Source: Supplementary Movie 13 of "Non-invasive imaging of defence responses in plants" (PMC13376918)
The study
The authors put the fungal bioluminescence pathway into plants, so that they make their own luciferin and glow without added substrate. In reporter lines the luciferase gene (nnLuz) is driven by a jasmonate- or salicylate-responsive promoter, and light is filmed with a consumer camera during normal development, wounding, infection and pest attack.

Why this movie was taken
It is the control in the long-term series on normal, untreated development. A Nicotiana benthamiana plant expresses luciferase from the constitutive 35S promoter, and the other pathway genes are also constitutive. Imaging of the series started from 4-leaf plants. Single view, plant's own light only; colours are a brightness scale (bar 14 to 850, unit not given; black and blue low, yellow and white high). Light can also depend on tissue metabolic activity. Sony camera, 30 s exposure, ISO 400, one picture every 30 min; printed clock runs from 0 to 51 days (described as 1.5 months). No spatial scale given.

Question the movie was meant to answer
When luciferase is expressed constitutively, where on the plant does light come from, and does its brightness or distribution change as the plant grows and flowers?

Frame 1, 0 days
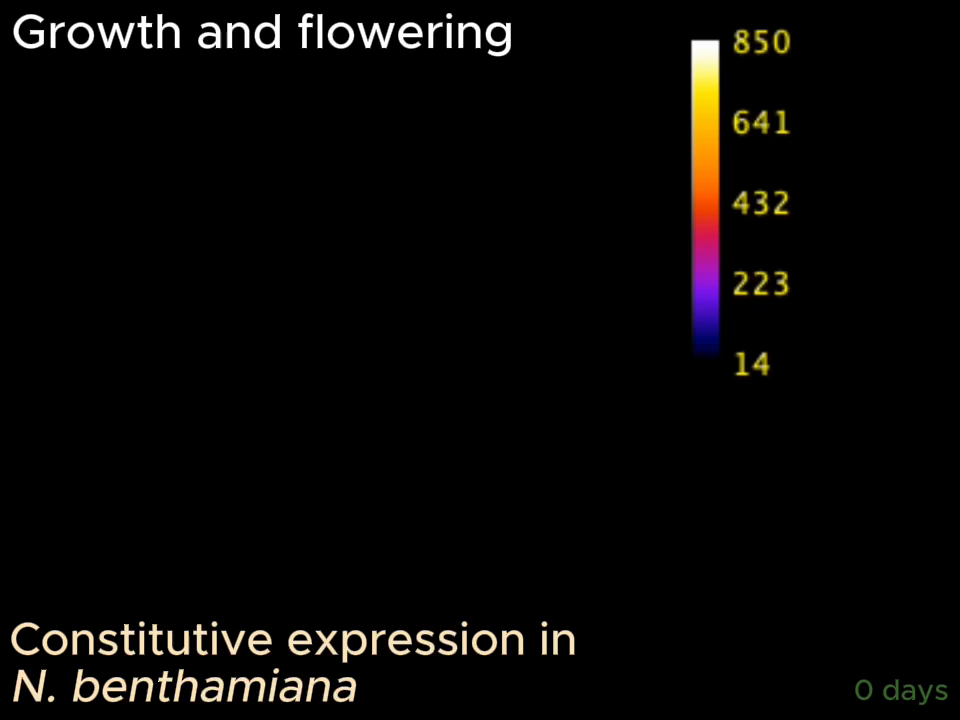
The plant is a young Nicotiana benthamiana, at about the four-leaf stage, whose cells make both the enzyme and the fuel for their own light. From other work on this pathway, hispidin synthase builds hispidin from caffeic acid, a phenylpropanoid intermediate, and malonyl-CoA. A hydroxylase then uses NADPH and oxygen to convert hispidin to the luciferin, 3-hydroxyhispidin, and the luciferase nnLuz oxidises that luciferin and releases a photon.

Here the 35S promoter drives nnLuz, and the other genes are constitutive too, so light should not depend on a jasmonate or salicylate signal. It can still vary with precursor supply, energy and reducing power, tissue thickness and 35S activity, which is broad but not perfectly even among tissues. The movie therefore tests how much pattern growth and flowering produce on their own, the baseline against which the hormone reporters must be judged.

At day 0 no leaf, stem or shoot apex can be made out, even in the close-up. That does not show that the pathway is off: a small plant may emit below the display floor, or the opening picture may be blank or fading in. Its brightness and distribution remain unknown until tissue appears.

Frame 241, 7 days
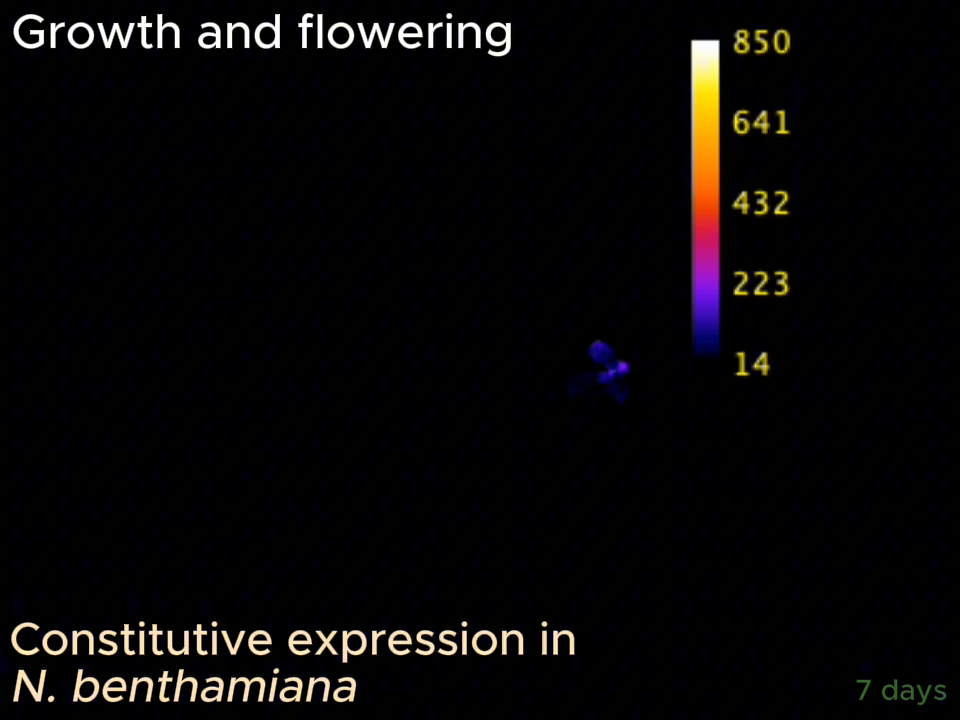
The young shoot is expanding its leaves and making more light as it does so. Its cells already glow on day 0: a few hours after the blank first picture, two small patches near the shoot centre reach about 40-50 on the scale. The pathway was therefore already running. By day 7 several leaf blades can be told apart, the peak is about 180, and the whole shoot emits roughly fifteen times as much.

The rise is not smooth. From about the second day, output climbs and falls back about once per printed day, with peaks often 1.2 to 1.7 times the following low. Constitutive expression does not exclude this: in duckweed, a different luciferase driven by 35S also shows a circadian rhythm (PMC12235419). Precursor, NADPH or oxygen supply could cycle here, driven by an internal clock or by room light and temperature.

The light is uneven: small leaves at the shoot centre are brightest, a small round leaf is intermediate, and the outermost blade is barely visible. Young cells, small and metabolically active, probably supply more luciferin per area, while expansion dilutes it. Stronger 35S activity in young tissue, or overlapping leaves at the centre, could give the same gradient.

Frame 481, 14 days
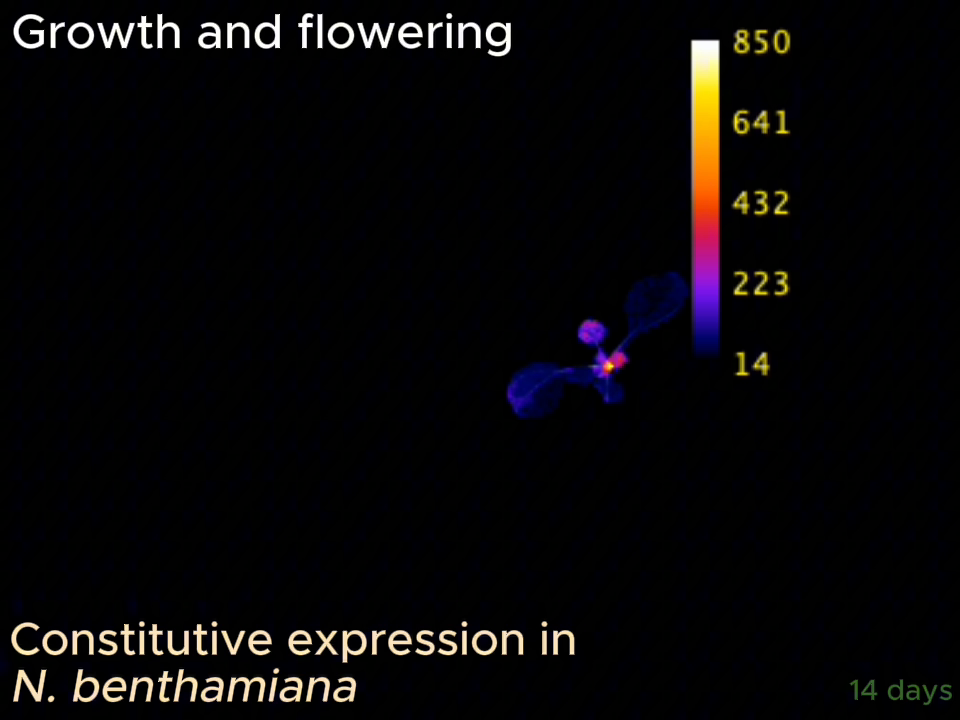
The shoot is expanding its leaves while light concentrates increasingly at its growing centre. The apex region climbs from about 180 to roughly 750 by day 12, then levels off near 700-790. Dividing cells and overlapping young leaves probably pack metabolic capacity, and perhaps 35S activity, into a small area. The daily rise and fall continues throughout: expanded blades are clear at each peak and almost lost at each low, so brightness has to be compared at matched phases.

Two long-stalked blades spread outward yet stay dim. One was the faint outer leaf at day 7 and is still expanding, so its low glow fits dilution as cells enlarge rather than old age. Petioles and midribs stand out from the blades; thicker tissue, strong vascular 35S activity or phenylpropanoid supply for lignin could explain this.

Age alone does not set brightness: a small round leaf enlarges only modestly, yet its average rises from about 100 to 160 at matched daily peaks, with its brightest parts near 250-300. If it is an early leaf or cotyledon, ageing could be changing its metabolism, as senescing leaves glow more in other autoluminescent tobaccos, but its age is not established here.

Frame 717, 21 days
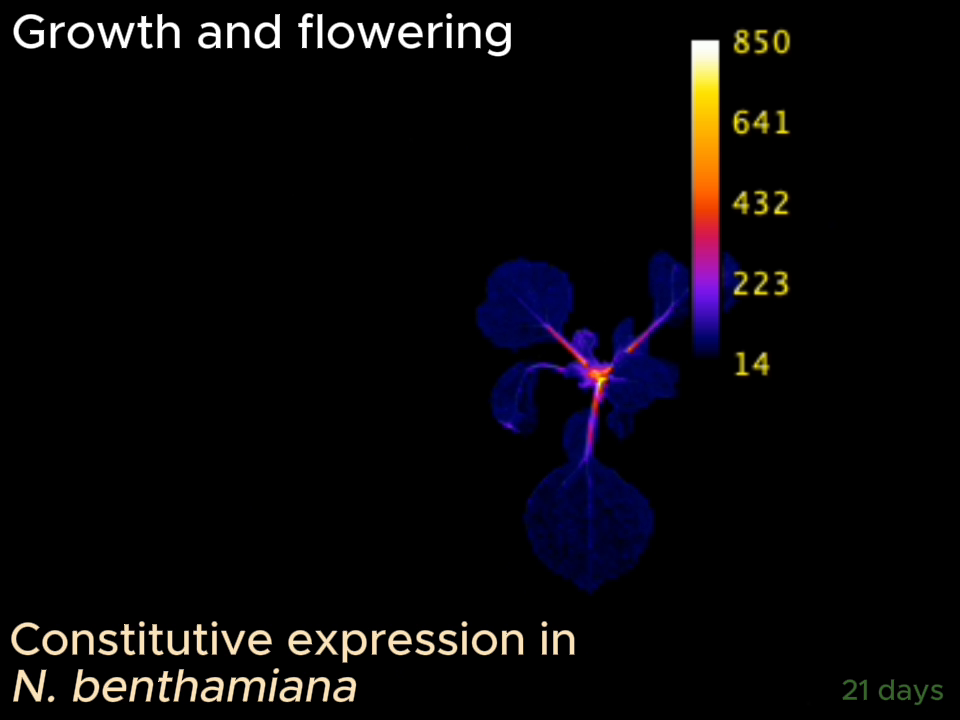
The shoot is producing leaves in succession, and strong light now extends from the apex into the petioles. Two new blades emerge and expand manyfold, with a third following. They stay dim while doing so, at about 50-80 at daily peaks and 35-55 at the lows, which fits dilution in thin, expanding lamina. The crown remains far brighter, ranging from about 470 to above 800, and several petioles reach 300-400 or more, brightest at the base and fading toward the blade.

Each newer petiole brightens as its blade expands, while an older leaf's petiole stays bright at its base, about 250-370 at most daily peaks, even after younger ones light up. Petiole brightness is therefore not a brief stage that passes quickly. Thickness and vascular 35S activity are simple explanations, and lignifying xylem drawing on phenylpropanoids, which include caffeic acid, could add to them.

The daily swing persists: blades and petioles rise and sink together about once per printed day, also in leaves that are no longer expanding fast. The small round leaf loses its prominence as a new blade overlaps it, so my ageing idea gains no support. No flowers are visible: vegetative growth alone already patterns constitutive light strongly.

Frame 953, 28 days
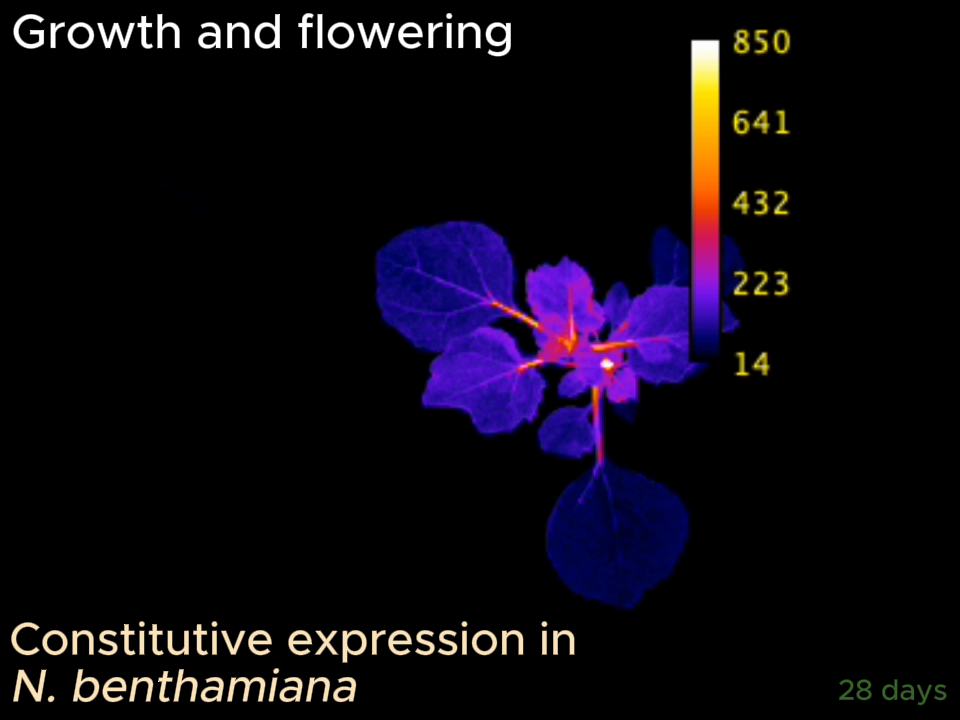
The shoot steps up its light output around day 26 while still cycling daily. Until day 25 the established upper blade peaks near 80-90 each cycle and sinks to about 50-65. From the peak of day 26 it reaches 100-110, with lows near 70, and holds that higher range through day 28. The next peaks bring the younger left blade to about 125 and the newest blade above 160. The large lower blade keeps its own range of about 35-55, which argues against a camera-wide shift.

The established blade brightens with little further enlargement, so the step is not simply dilution ending. It may reflect more precursor or energy supply to younger leaves as the plant matures, perhaps approaching flowering; a change in light, water or nutrients could do the same. Young blades stand raised and folded inward near each bright phase and spread again as they dim, so leaf movement follows the same daily rhythm.

A compact spot at the crown nears the top of the scale from about day 22 and saturates from day 23. It may be the shoot apex or an axillary bud, packed with dividing cells. On the left, a new blade expands over the old, drooping leaf and hides it. No open flower is visible.

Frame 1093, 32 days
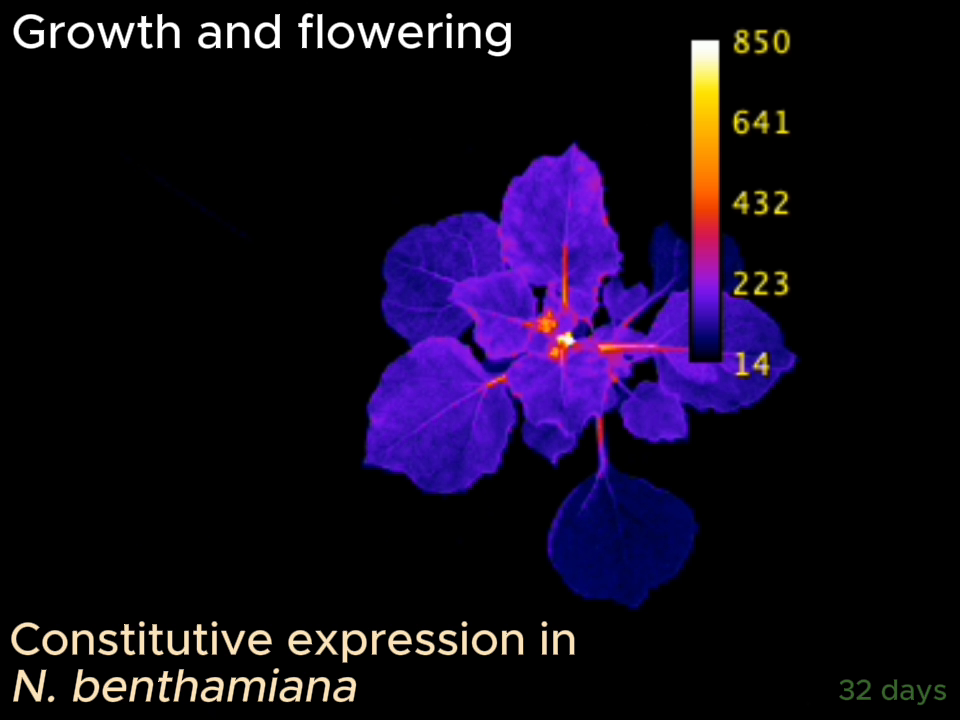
The shoot expands several new leaves while its light rises and falls once per printed day. It peaks on each of days 28, 29, 30, 31 and 32 and sinks between them: the left blade moves between about 125-155 and 100-115, and the newest large blade between about 160-185 and 95-125. The interval is almost constant at about 1.04 printed days. Such regularity fits a circadian or light-driven rhythm in metabolism far better than irregular stress; the movie does not show room lighting, so the two cannot be separated.

Young blades fold inward in the bright phases of days 28-30 and spread in the dim ones. Raised, overlapping blades may therefore stack some of their light. By day 32 the upper blades are bright again while much flatter, with wavy margins, so stacking is not the whole cause.

The newest blades are more pointed, with midrib and petiole bases above 400, as in earlier leaves. The saturated spot of day 28 shrinks while another forms beside it, joined by bright clusters of about 450-600. Several compact sites fit young buds or leaf primordia better than a single apex. Whether they are floral is unknown; no flower is open.

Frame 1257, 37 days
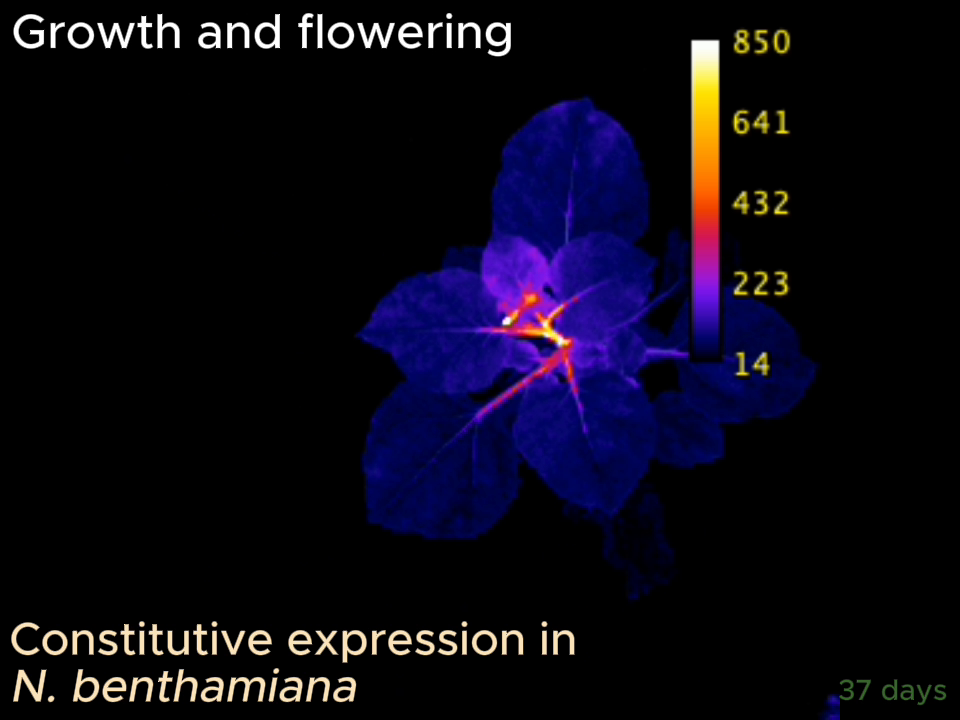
The shoot is probably beginning to elongate its stem, while its leaves lose output over successive daily cycles. From about day 34 a bright, branched axis lengthens from the crown, and by day 37 saturated spots sit at its outer end. This fits a bolting stem carrying young buds, though some branches are petioles; no open flower is visible. Dividing tips and lignifying stem would both be rich in precursor.

The daily rhythm continues, but its peaks weaken from day 34: typical leaf brightness falls from about 145 to 125 and then below 100 at the peak of day 37, and the lows fall from 100 to about 80. A camera change is unlikely, because the crown still saturates. Shoot-wide water stress or another metabolic change could explain it.

The large lower leaf fades and, within a few hours on day 37, crumples. Such speed fits loss of turgor better than senescence, and it shows none of the glow I suggested ageing might bring.

A new leaf emerging around day 35 reaches about 235, falls to 160-170, peaks near 265 and falls again while expanding, so it shows the daily swing rather than plain dilution. Blades are bright while flat at the peaks of days 34-35, so folding is not required for the bright phase.

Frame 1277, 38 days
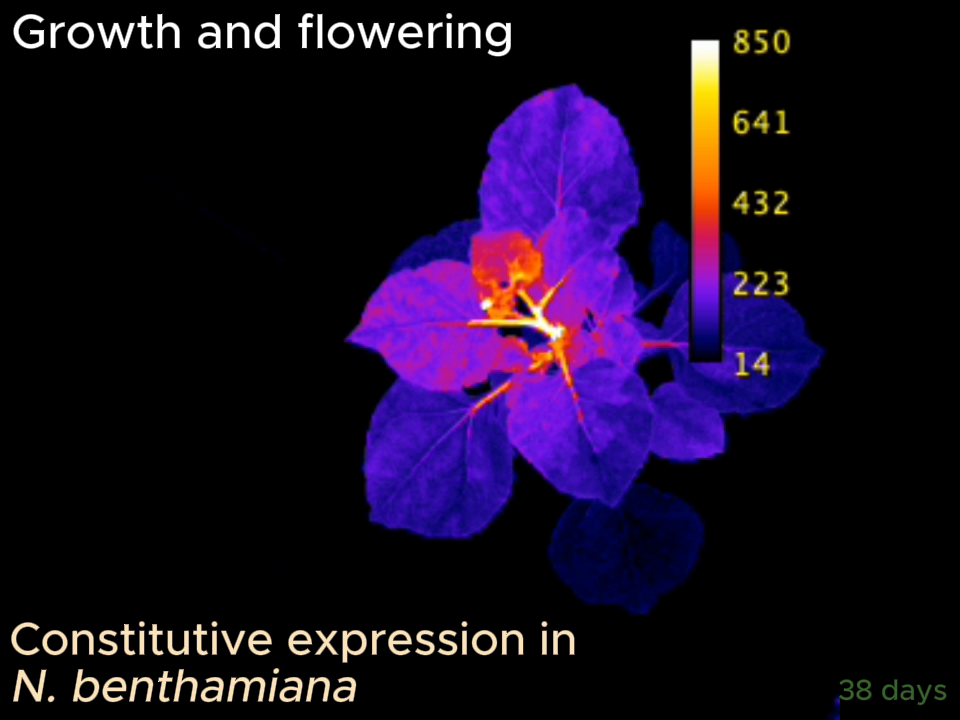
The plant is probably recovering from a water shortage: the large lower leaf, still crumpled late on day 37, opens back into a flat, round blade within about three hours. It was therefore reversibly wilted rather than collapsing from senescence, though it remains the dimmest leaf and could still be ageing.

Light then climbs across the shoot within roughly eight hours. The lower leaf has regained its outline while most blades are only beginning to brighten, which fits turgor returning first, with metabolism and precursor supply following. The climb comes when the usual daily rise is due, so part of it is rhythm. But total light rises about two and a half times, against the usual 1.2 to 1.7, so something was added to the daily swing. Watering is the simplest cause, but it is not shown.

The response is uneven, which argues against a simple camera change. The young upper leaf rises from about 180 to 400, a neighbouring blade from about 70 to above 200, and older blades gain less. Petioles and the central axis brighten too, with more of the axis saturated. Growing tissues probably have the greatest capacity to resume luciferin synthesis. No open flower is visible.

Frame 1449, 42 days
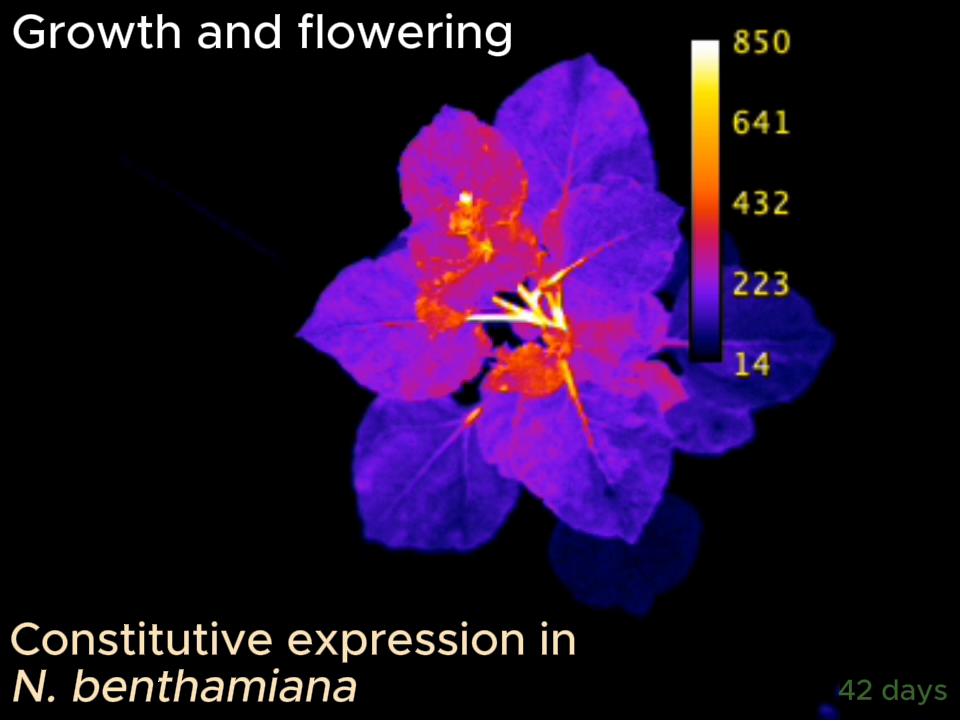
The shoot is building its upper part while its light keeps cycling daily, now at a higher level than before it wilted. After the day-38 recovery, output peaks again on each of days 39, 40, 41 and 42; typical leaf brightness moves between about 100-115 and 130-160, and even the lows stay above those of day 37. That persistence supports a real recovery on day 38, probably rehydration, lying on top of the daily rise. Blades remain flat through these cycles, so neither wilting nor folding is needed for the daily dimming.

The young upper leaf spreads from a compact form and enlarges through several bright and dim phases. It is near 100-150 at lows and reaches 300-350 at day 42 while still enlarging, so greater output, probably from more precursor or energy, outweighs dilution. Small leaves beside the crown also enlarge and reach 300-450 in bright phases, while the old lower leaf stays near 40.

The axis shows more bright branches, probably elongating side shoots and petioles. Rhythm is visible there too: the saturated part widens at peaks and shrinks at lows. Saturated tips may be buds, but no open flower is visible.

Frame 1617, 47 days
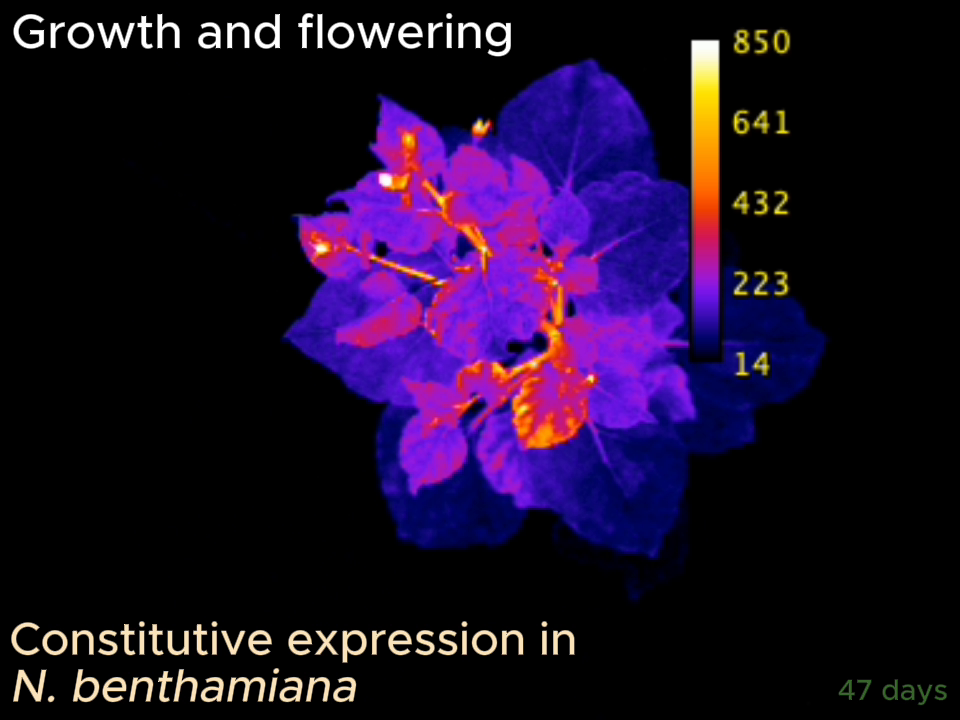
The shoot has flowered: one saturated tip is confirmed as a floral bud. It extends on a narrow tube over days 43-45, and late on day 45 its corolla opens into a star of lobes within about three to five hours, beginning at the daily low of the leaves. Opening drops the light from at least 850 to about 600-650. The corolla then folds to a compact form near 780, spreads again at about 370 on day 46, and is compact and near 780 once more on day 47. This repeated movement fits daily opening and closing; in *Nicotiana attenuata*, opening is clock-controlled (PMC13017589). Petals packed together and then spread thin could explain much of the change. Other saturated tips are probably further buds.

Side shoots elongate and unfold small leaves. They peak near 450-550 in each bright phase and sink to about 200-300 in each low; day 47 is such a low, with the axis mostly below saturation and the lowest leaf nearly invisible. The oldest blades stay dimmest, perhaps because growth elsewhere draws resources or because they are shaded.

The large upper leaf disappears from view within about three hours at the start of day 43; such an abrupt change points to displacement or removal rather than gradual ageing.

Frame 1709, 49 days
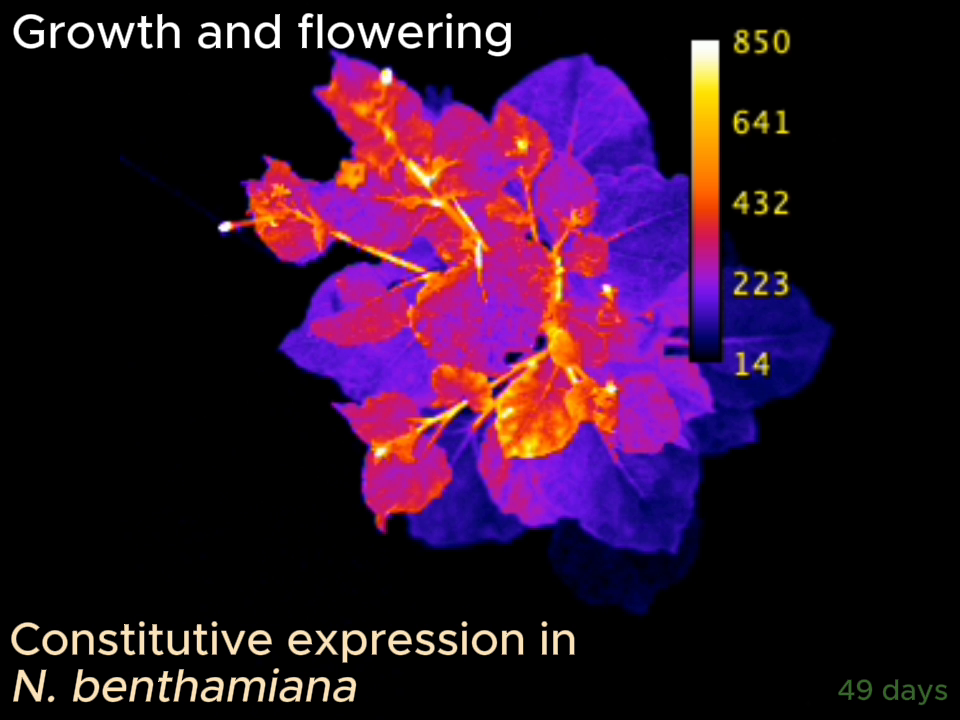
The flowering plant swings its light output up and down while its flowers pass through their lives one by one. Most young leaves rise from about 200-300 to 350-550, dip on day 48, recover, fall again early on day 49, then rebound. These swings keep the same interval of about one printed day as in the vegetative shoot, so flowering does not visibly change the period. Old blades follow weakly; even the lowest leaf regains its outline in bright phases, and the axis saturates again in places.

The first flower goes the other way. It spreads again and drops from about 780 to 300 and then near 200 while leaves brighten. When it should next be compact and bright it stays near 230, and later it is only a faint lobed star. Each opening has been dimmer than the last, which fits an ageing corolla losing metabolism.

A second bud stays saturated through the leaf lows of days 48 and early 49, then opens into a star near 500 just as the leaves leave their low. This is the same daily phase at which the first flower opened, and again consistent with packed petals spreading thin. A third bud pushes out on a tube with a saturated tip, and side shoots carry more bright tips, probably buds.

